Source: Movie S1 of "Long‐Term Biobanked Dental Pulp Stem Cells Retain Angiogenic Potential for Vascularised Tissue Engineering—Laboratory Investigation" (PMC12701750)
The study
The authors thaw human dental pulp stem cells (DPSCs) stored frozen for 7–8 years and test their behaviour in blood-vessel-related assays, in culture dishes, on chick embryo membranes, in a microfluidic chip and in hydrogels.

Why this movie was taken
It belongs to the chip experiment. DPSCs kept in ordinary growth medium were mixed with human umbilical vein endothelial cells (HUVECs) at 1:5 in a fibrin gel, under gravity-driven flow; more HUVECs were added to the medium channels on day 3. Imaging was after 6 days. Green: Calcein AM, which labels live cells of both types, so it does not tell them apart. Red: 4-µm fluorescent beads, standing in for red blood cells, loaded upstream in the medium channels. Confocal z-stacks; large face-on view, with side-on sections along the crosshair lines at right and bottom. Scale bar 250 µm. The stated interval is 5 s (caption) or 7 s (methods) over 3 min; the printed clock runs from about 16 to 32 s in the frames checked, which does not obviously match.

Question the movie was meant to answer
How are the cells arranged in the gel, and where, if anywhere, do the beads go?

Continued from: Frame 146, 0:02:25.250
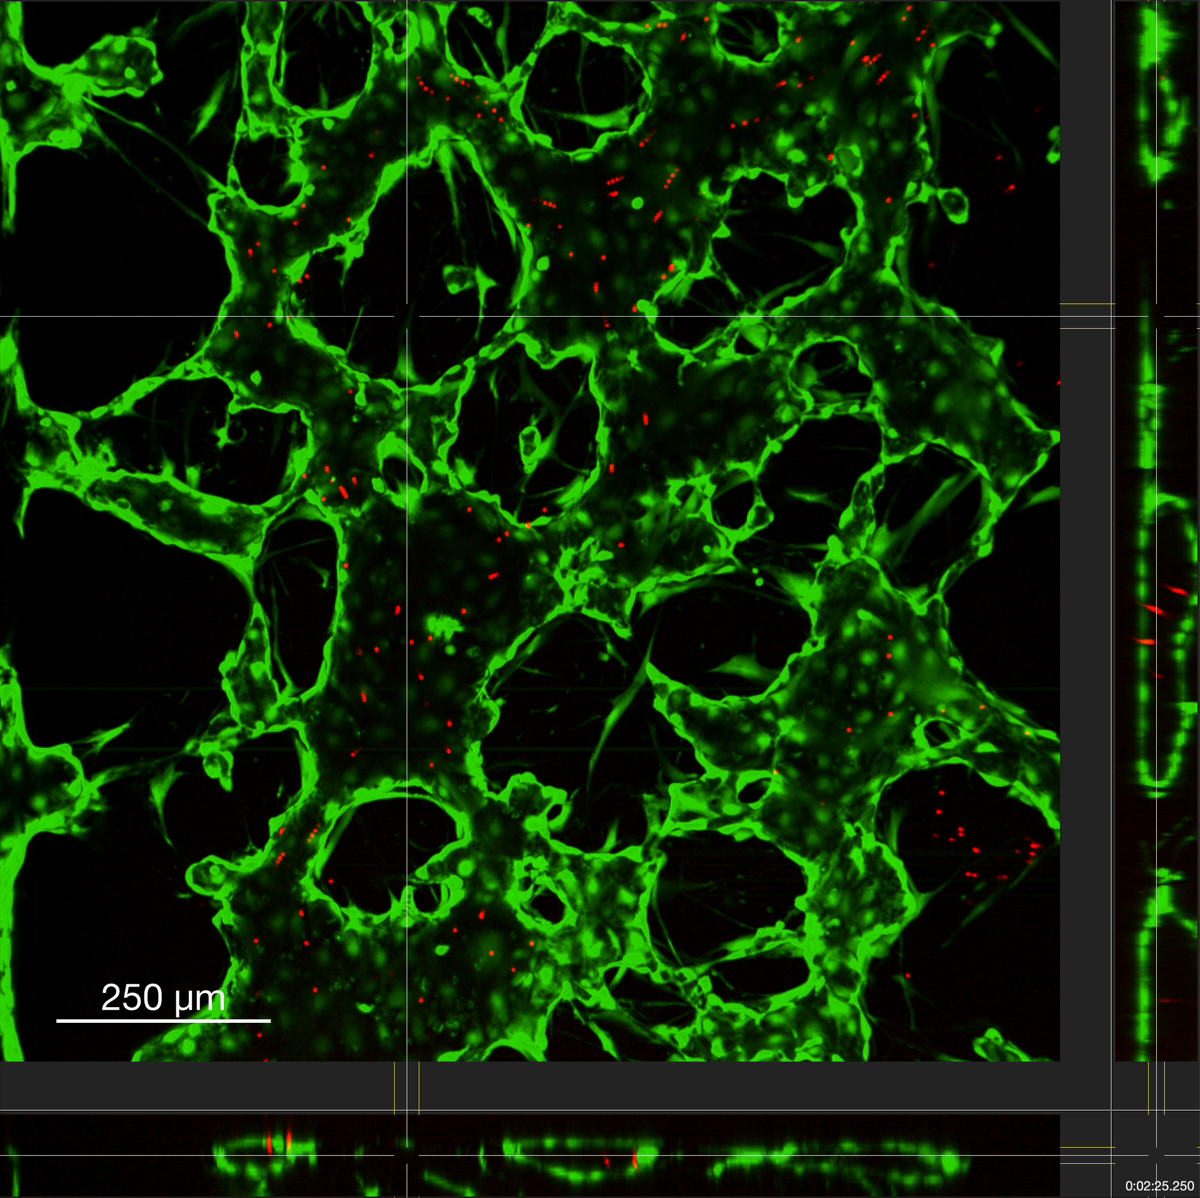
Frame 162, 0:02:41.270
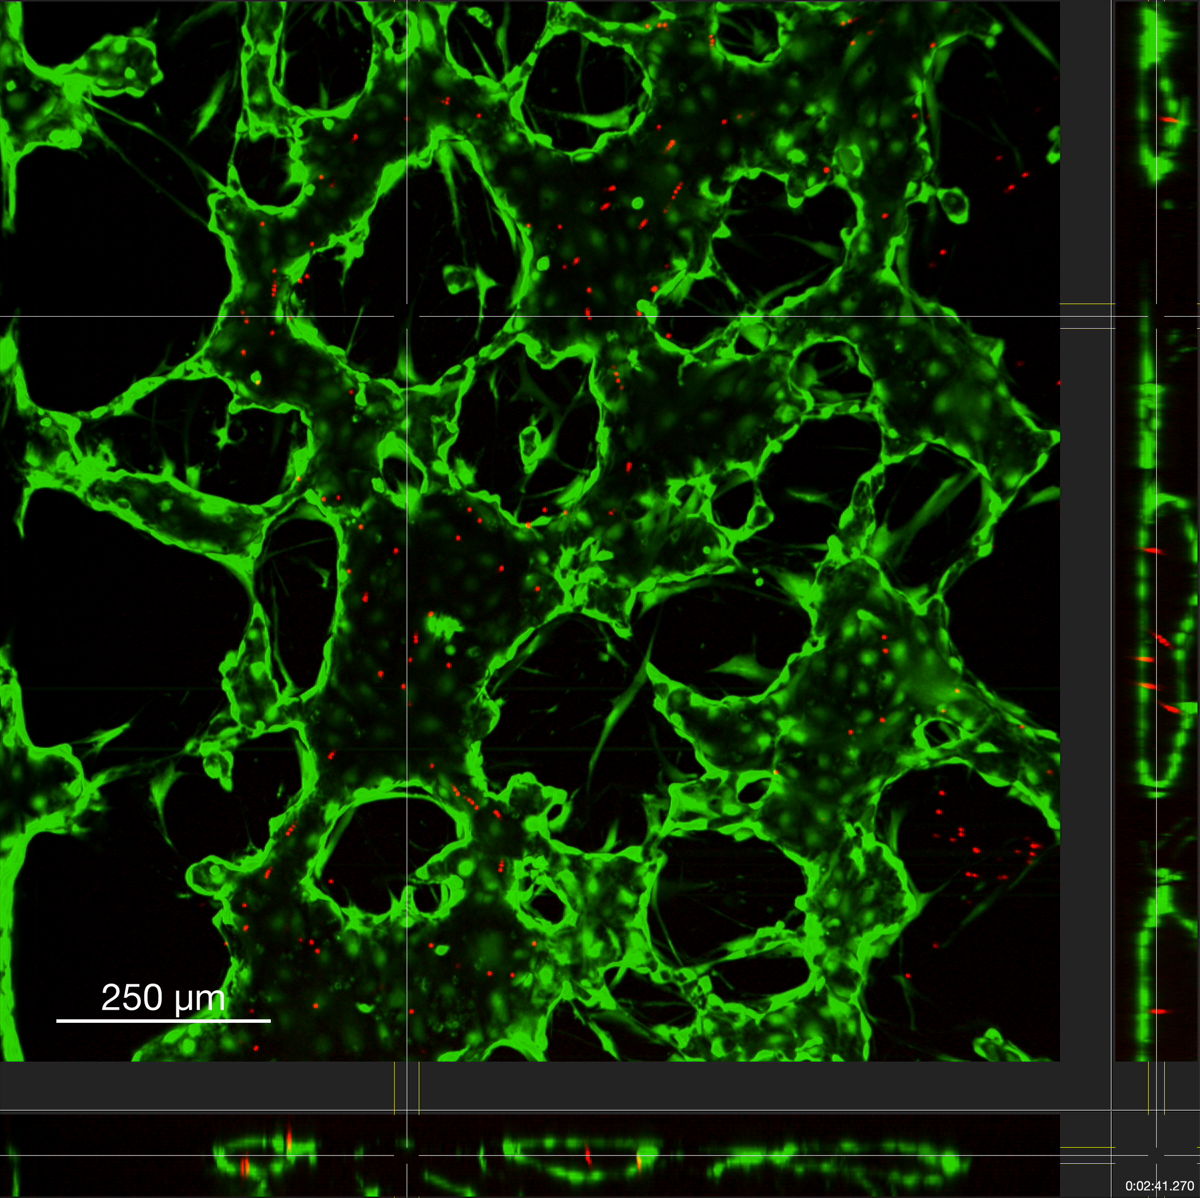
The network is now perfusing steadily, with successive beads probably taking the same routes at similar speeds. In the passage right of the middle gel island, two likely matches follow nearly the same path about 11 s apart, each at roughly 10–12 µm/s. That repeatability suggests a nearly constant pressure head over these seconds, acting on conduits whose walls stay put.

Flow still divides around the lower island, with bead groups now in both passages beside it. Five beads lie at different depths inside the wall ring of the broad central-left vessel. Their traces tilt because each bead moves while the depth is scanned, and the tilt gives about 12 µm/s in mid-lumen but only 2–3 µm/s beside one wall, the profile expected of viscous flow dragging on endothelium. Two beads beneath the middle island hold their places while others change around them, so at least these are probably stuck to endothelium.

The lower-right cluster is unchanged. Another pair near the upper-right edge, also outside labelled vessel walls, has stayed put, so beads lodge outside the vessels at more than one site.

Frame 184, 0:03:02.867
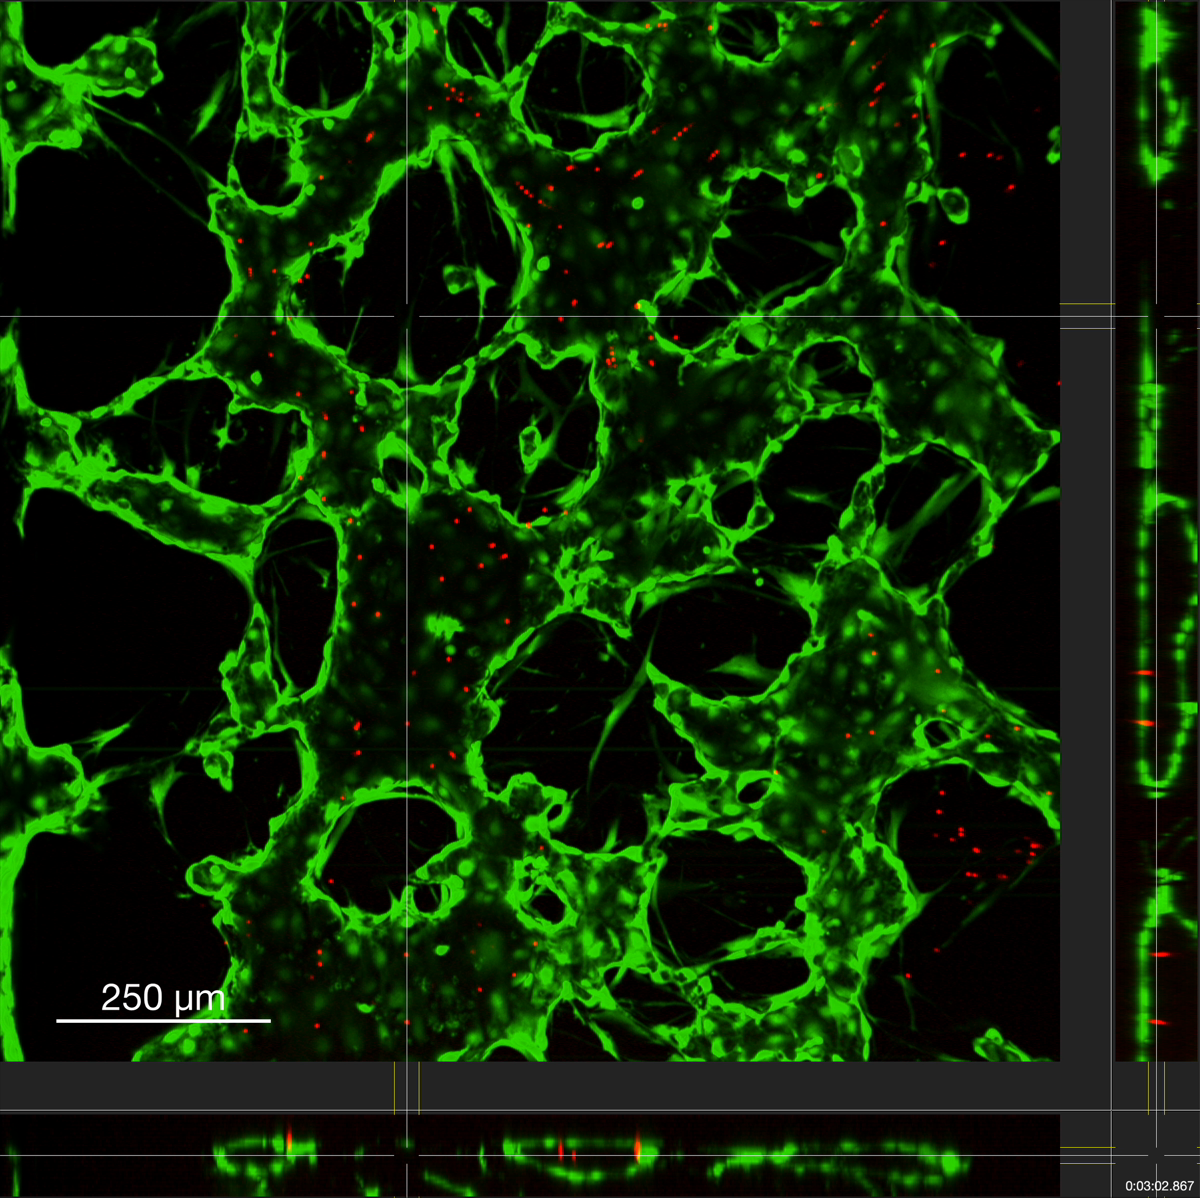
The network passes most beads on while a minority stays behind, and supply to the lower branches looks uneven. The passages beside the lower gel island, which held bead groups 21 s ago, are almost empty, and the lumens beyond hold about as many beads as before, so those groups have probably moved on downstream without plugging these passages. The broad central-left vessel has fewer beads in its side section, though face-on its number is little changed. Uneven bead loading upstream or at branch points could explain the gaps without any change in vessel diameter, since the walls stay in place.

About 28 beads now keep fixed positions within the labelled vessels, among them beads below the middle island and at the right wall of the left branch, consistent with attachment to endothelium; the lower-right cluster's core is also unchanged.

In the space near the upper-right edge, the resting pair remains, while newer beads drift leftward past it at about 3–4 µm/s. That space beyond the labelled walls probably still exchanges fluid slowly, through a leak or a poorly labelled lumen.

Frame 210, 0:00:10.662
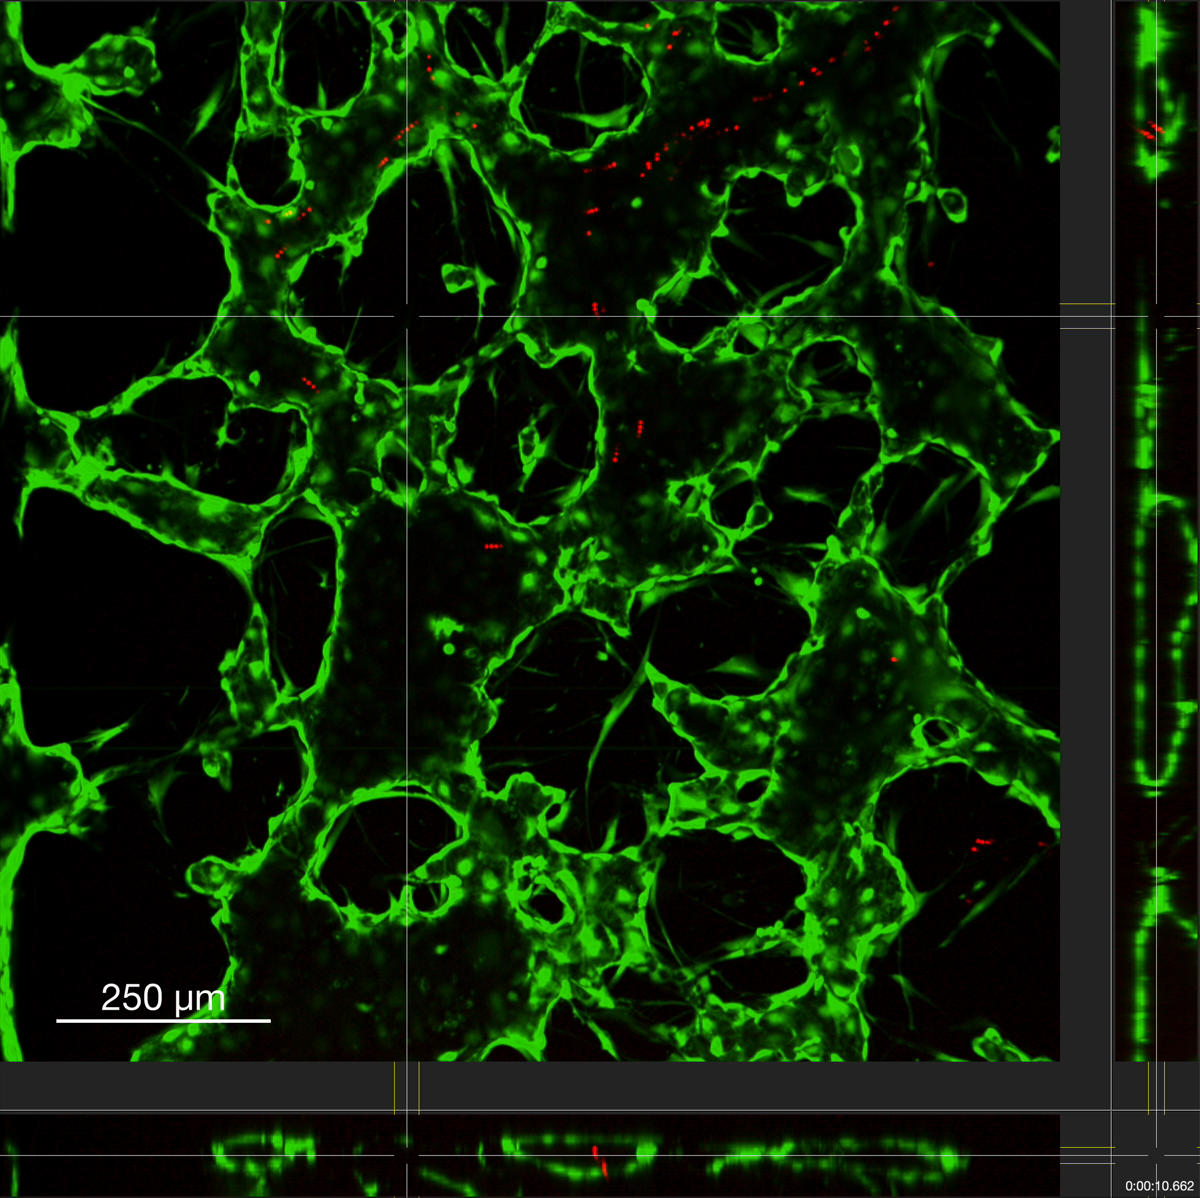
The clock has restarted at zero, so the near-empty lower vessels do not show beads washing out after three minutes. This is probably the start of the same recording, before the 16 s view, and it shows the beads first spreading through the network. They string along the wide upper vessel from its upper-right feeder, then split between the left branch and the passage right of the middle island. One has just reached the broad central-left vessel, whose side section is otherwise bead-free, and the lowest lumens show none. This filling order supports downward perfusion from an upstream channel, with later sparseness below partly reflecting transit time. A second, separate inlet is also active: a bead has entered the broad lower-right vessel from the right edge of the view, slowing from about 16 to 6 µm/s as it goes deeper.

The wall below the middle island is still bare, so the beads that lodged there probably attached during imaging.

The lower-right space holds only a few beads. A short dotted row there has shifted leftward by about 6 µm/s, so it is filling now through a small inflow from the right, by leak or unlabelled lumen.

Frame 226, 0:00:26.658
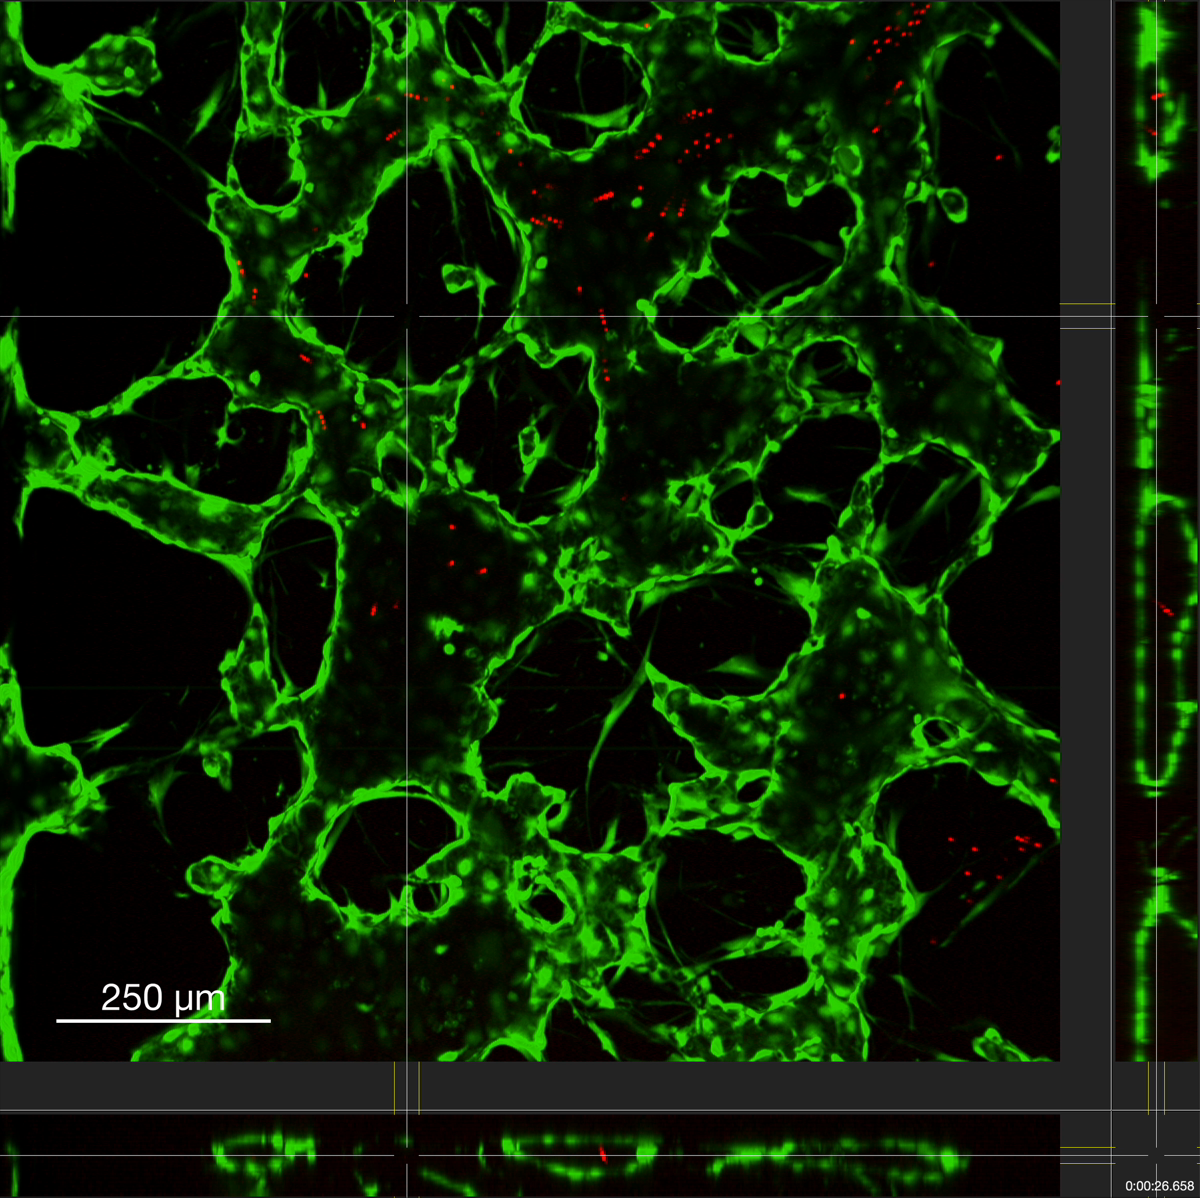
The network is filling from its upstream end. Over 16 s, more beads have entered through the upper-right feeder and spread across the wide upper vessel, while the lowest lumens remain empty. That order supports transit time, rather than blockage, as the main reason they fill later.

Both routes around the middle gel island now appear to supply the broad central-left vessel. In the left branch, probable matches descend at about 12–18 µm/s. Once in the broad vessel, a leading bead heads downward at roughly 12 µm/s, but two others just below the middle island make only about 3–5 µm/s, as expected in slower near-wall streams. The vessel's side section, bead-free before, now cuts beads within its ring.

The lower-right space gains beads as quickly as the lumens do, going from a few to about eight, scattered rather than in one row. This strengthens the case for early inflow by leak or unlabelled lumen, followed by retention.

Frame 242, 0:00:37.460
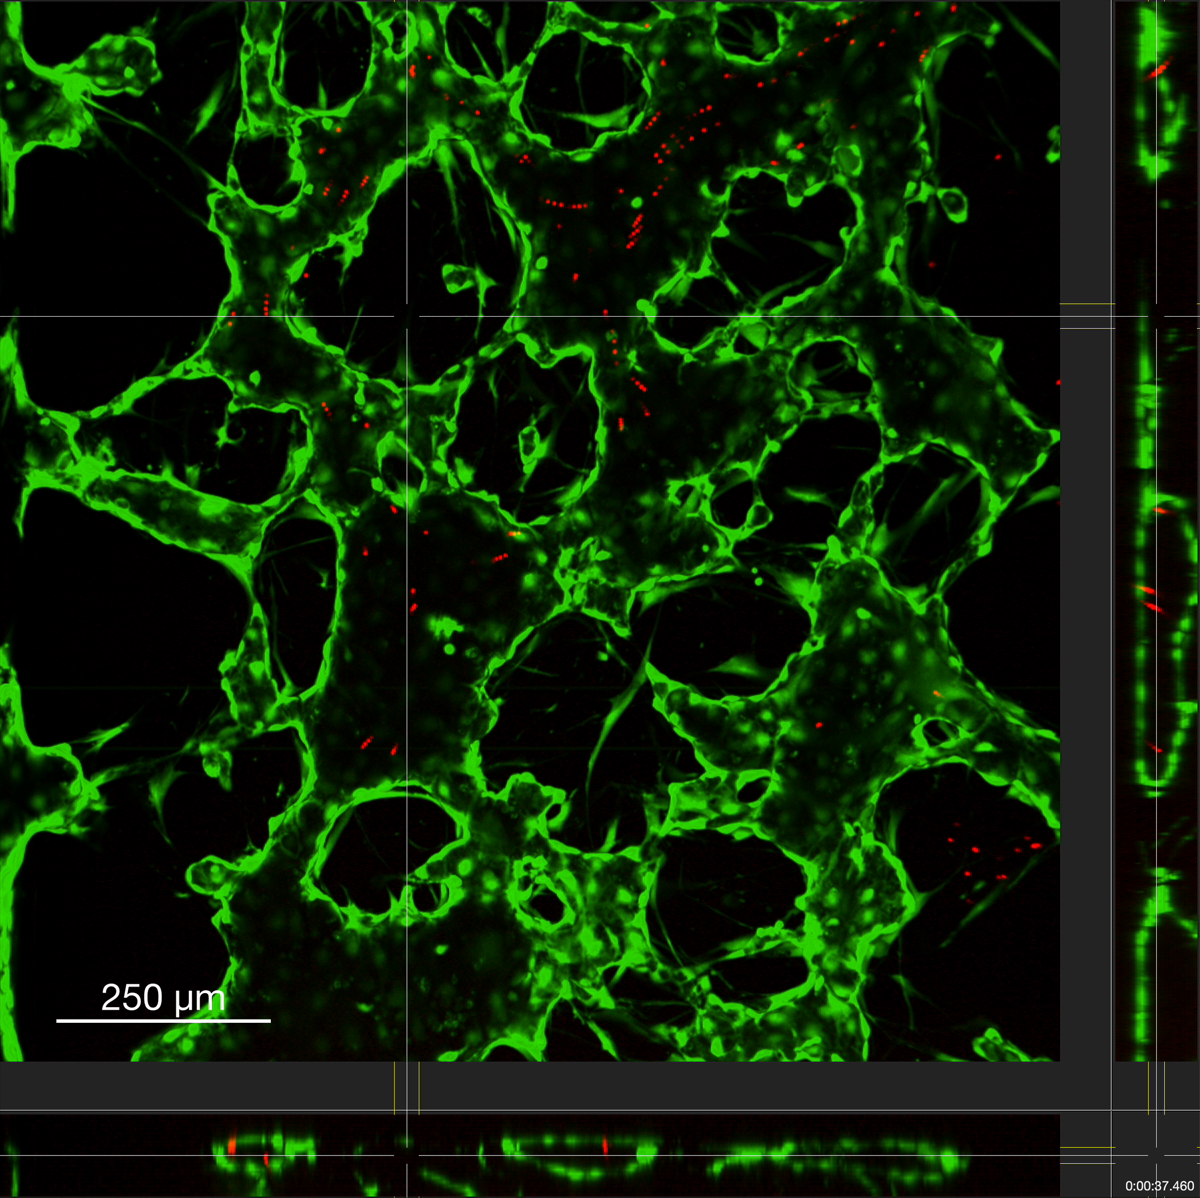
The broad central-left vessel is now a working conduit fed by two parallel routes. A bead pair can probably be followed through three stacks, descending about 80 µm per step, or 14–17 µm/s, to just above the lower gel island. Nearer the middle island, beads from the right-hand route drift toward the vessel's midline at only about 2–9 µm/s, consistent with slower streams near walls. The horizontal section cuts beads within both feeding lumens. One bead now overlaps the calcein-labelled wall below the middle island, perhaps touching endothelium.

The broad lower-right vessel has its own inlet at the right edge of the view. A new bead enters there at about 14–18 µm/s, while one deeper inside creeps at roughly 4 µm/s, suggesting that flow fades along a vessel with few open outlets. The lowest left lumens remain empty.

In the gel-island space beyond that vessel, most beads have held their positions while lumen beads were replaced, so beads that enter it are mostly retained. This appears to replay my first 37 s view, so their agreement is not independent evidence.

